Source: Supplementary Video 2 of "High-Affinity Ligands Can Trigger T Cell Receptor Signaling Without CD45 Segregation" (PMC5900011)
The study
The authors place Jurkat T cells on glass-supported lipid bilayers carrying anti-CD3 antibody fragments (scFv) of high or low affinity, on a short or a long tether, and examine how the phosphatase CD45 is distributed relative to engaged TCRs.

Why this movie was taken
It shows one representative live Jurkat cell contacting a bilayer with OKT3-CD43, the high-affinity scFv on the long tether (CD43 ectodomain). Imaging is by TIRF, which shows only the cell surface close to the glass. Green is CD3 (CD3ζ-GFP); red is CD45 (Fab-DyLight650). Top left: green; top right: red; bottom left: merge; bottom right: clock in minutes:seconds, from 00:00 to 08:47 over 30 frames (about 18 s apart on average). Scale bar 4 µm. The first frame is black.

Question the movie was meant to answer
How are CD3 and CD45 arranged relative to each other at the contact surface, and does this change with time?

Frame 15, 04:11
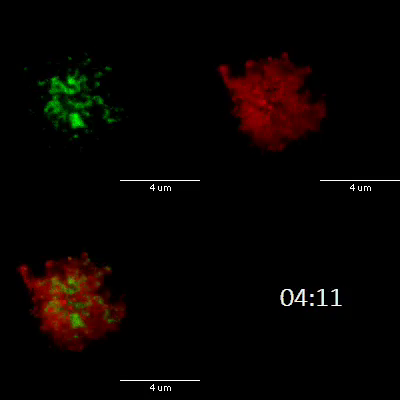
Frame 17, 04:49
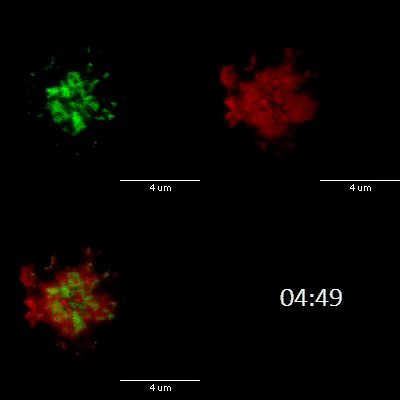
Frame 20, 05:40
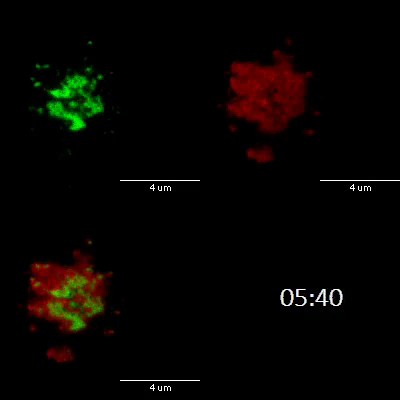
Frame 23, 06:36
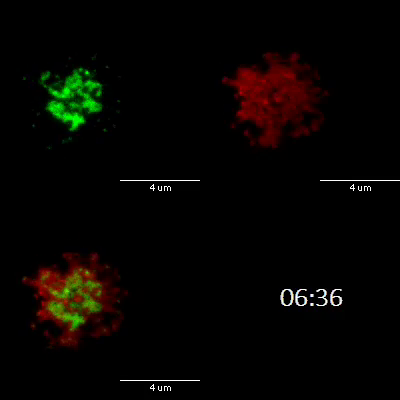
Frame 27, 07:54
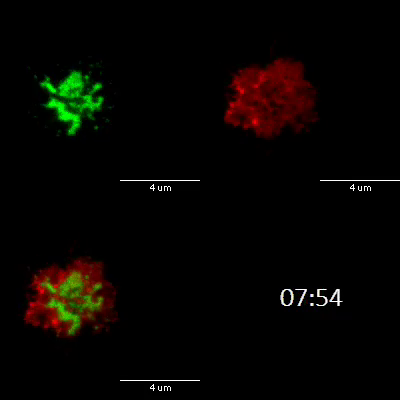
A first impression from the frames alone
The apparent withdrawal may be membrane doming: CD45 touchdowns form a halo near the former contact edge. At 05:58 roughly seven separate CD45-rich, CD3-poor spots and patches surround most of the contact. By eye they lie at a similar distance from its centre, about 2.2-2.6 µm, which is close to the footprint radius at its widest spread (04:11). A non-contact zone separates many of them from the main contact. By 06:16 some on one flank form an arc around uncovered gaps, and by 06:36 much of the gap has filled. My notes read the area loss as edge retraction. A second reading is that the cell margin stayed down, or kept probing at the same radius, while the membrane between margin and centre arched beyond TIRF range and later settled. The cell would then have a pinned centre, a raised annulus and a touching rim. Doming is inference; the spot arrangement and gap filling are visible.

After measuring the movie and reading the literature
Shrinking T-cell contact leaves outlying touch spots
In one filmed T cell, while the main contact with an antibody-coated surface shrank, a broken ring of small CD45-bearing, CD3-poor spots appeared around it for about a minute and a half; whether the membrane between them lifted off was not measured.

The test that would settle the reader's idea, membrane height or the true cell edge, cannot be done on this movie. What follows concerns one cell and one episode.

This Jurkat cell, on the long anti-CD3 ligand, reaches its widest main contact at 04:11 and loses 31% of it by 05:58. Meanwhile CD45-bearing, CD3-poor spots gather around it: none at 04:11, eight at 05:58 (four to eight over thresholds), none by 07:54. Along 31% of directions at 05:58 one crosses contact, a gap, then contact again, against 4% at 04:11 and 1% at 07:54. Brightness and CD3 position are too steady for defocus or drift.

The claim that spots mark the former edge is not confirmed. From 05:06 to 05:58 they average 0.2-0.3 µm beyond the 04:11 edge and do not consistently follow its shape; their radii look uniform only at 05:58. From 05:06 to 05:40 only 9-21% of spot area lies on ground touched in frames 2-16. Against my reading, this rises to 48-64% at 05:58-06:16, and mean outermost radius falls slightly rather than growing. Of 21 tracks 11 last a single frame; of 6 longer ones 4 move in and 2 out. About 40% of the gap fills by 06:36-06:55, beside both main contact and spots, after which the hull contracts.

My best reading, at about 0.55, is that close contact contracts while the cell body still overhangs and probes with short protrusions, which can reach only a narrow belt where a wider cell curves away. The overhang is inferred. A pinned rim with a raised annulus (0.2) and retraction remnants (0.17) remain open.

In the paper's opened stills, 2 of 7 other OKT3-CD43 cells show a rim and dark annulus (Supplementary Fig. 2), as does one short-ligand cell (Fig. 4D), uncommented in passages read. Figs 7 and 8 were not opened. The other movie has no halo.

Transient T-cell contact spots (PMC4361759), post-peak decline of Jurkat contact (PMC4657482) and uneven contact height (PMC8587899) are known. What is left is their combination in one shrinking contact, and a caution that a CD45 TIRF outline need not be the cell outline.

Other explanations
1. The first reader's doming (centre pinned, annulus raised, rim still down near the old edge, later settling): about 0.2. For: mean outermost radius changes little, 2.29 to 2.14-2.20 µm; fill occurs beside both main contact and spots; 2 of 7 other OKT3-CD43 cells show a CD45 rim around a dark annulus at 3 min, absent at 10 min. Against in this cell: f18-21 spots average 0.2-0.3 µm outside the 04:11 edge without following its shape, the rim is fragmentary (31% of rays at most), and the hull contracts after f21.
2. Edge retraction leaving remnants or fibres: about 0.17. For: 59% of the f21 gap had been contact at f15; spot overlap with f15 is 69% at f17, and with f2-16 is 48-64% at f21-22. Against: 9-21% at f18-20, and the bottom patch grows f18-21.
3. Close membrane lacking CD45 by lateral sorting: about 0.05. CD3 is also low there; untested without a membrane dye.
4. Defocus, bleaching, drift or debris: about 0.03. Brightness and CD3 centroid are steady; some spots join the main contact.

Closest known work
Nearest, PMC4361759 (opened, passages): TIRF of membrane-labelled T cells; transient contact spots about 0.4 µm wide, under 1 s to a minute or more, little lateral motion, read as protrusion tips. Same kind of spot and lifetime; it concerns first contact. Left as new: such spots ringing a contact that is shrinking, in one cell.
PMC5900011 (source, opened): rims with dark annuli pictured in Suppl. Fig. 2 and Fig. 4D, uncommented in what I read; no time course.
PMC4657482 (opened, passages): interference microscopy of Jurkat cells; contact peaks within 2-3 min of spreading, then declines slowly over tens of minutes. Same rise and fall; slower fall, no halo in passages read.
PMC8587899 (opened, passages): T-cell receptor heights 0-300 nm above the bilayer and an inclined membrane at a lamellipodium; fixed cells, no time course.
PMC6663088 (opened, passages): polarised TIRF of mast cells; receptor-free contact regions are more curved. PMC8343233 (opened, passages): nothing relevant found.
PMC5821895, PMC10036606 (abstract openings only): microvillar contacts and CD45 segregation.

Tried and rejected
Spots against the 04:11 edge along the same rays: no consistent match.
Random-position null: f21 only, and dependent on outer limit.
Shuffled main-edge-plus-gap null: P=0.02-0.26 for f18-22, not decisive. Spot radius correlates 0.53-0.80 with the current main edge at f19-22, -0.21 at f18 (n=3).
Earlier claims narrowed on rechecking: 'envelope grows' (hull does, mean outermost radius does not), 'mostly ground not touched before' (f18-20 only), 'most spots move inward' (4 of 6 longer tracks).
First measurement clipped rows below 145, replaced by; failed gap script rerun as a check.
Ray-gap index in Video 1 is not a clean control: CD45 holes inflate it to 0.34 and it depends on threshold.
Not possible here: widefield, interference or multi-angle TIRF, membrane dye.
Searches cover titles and abstracts only; absence is weak evidence.

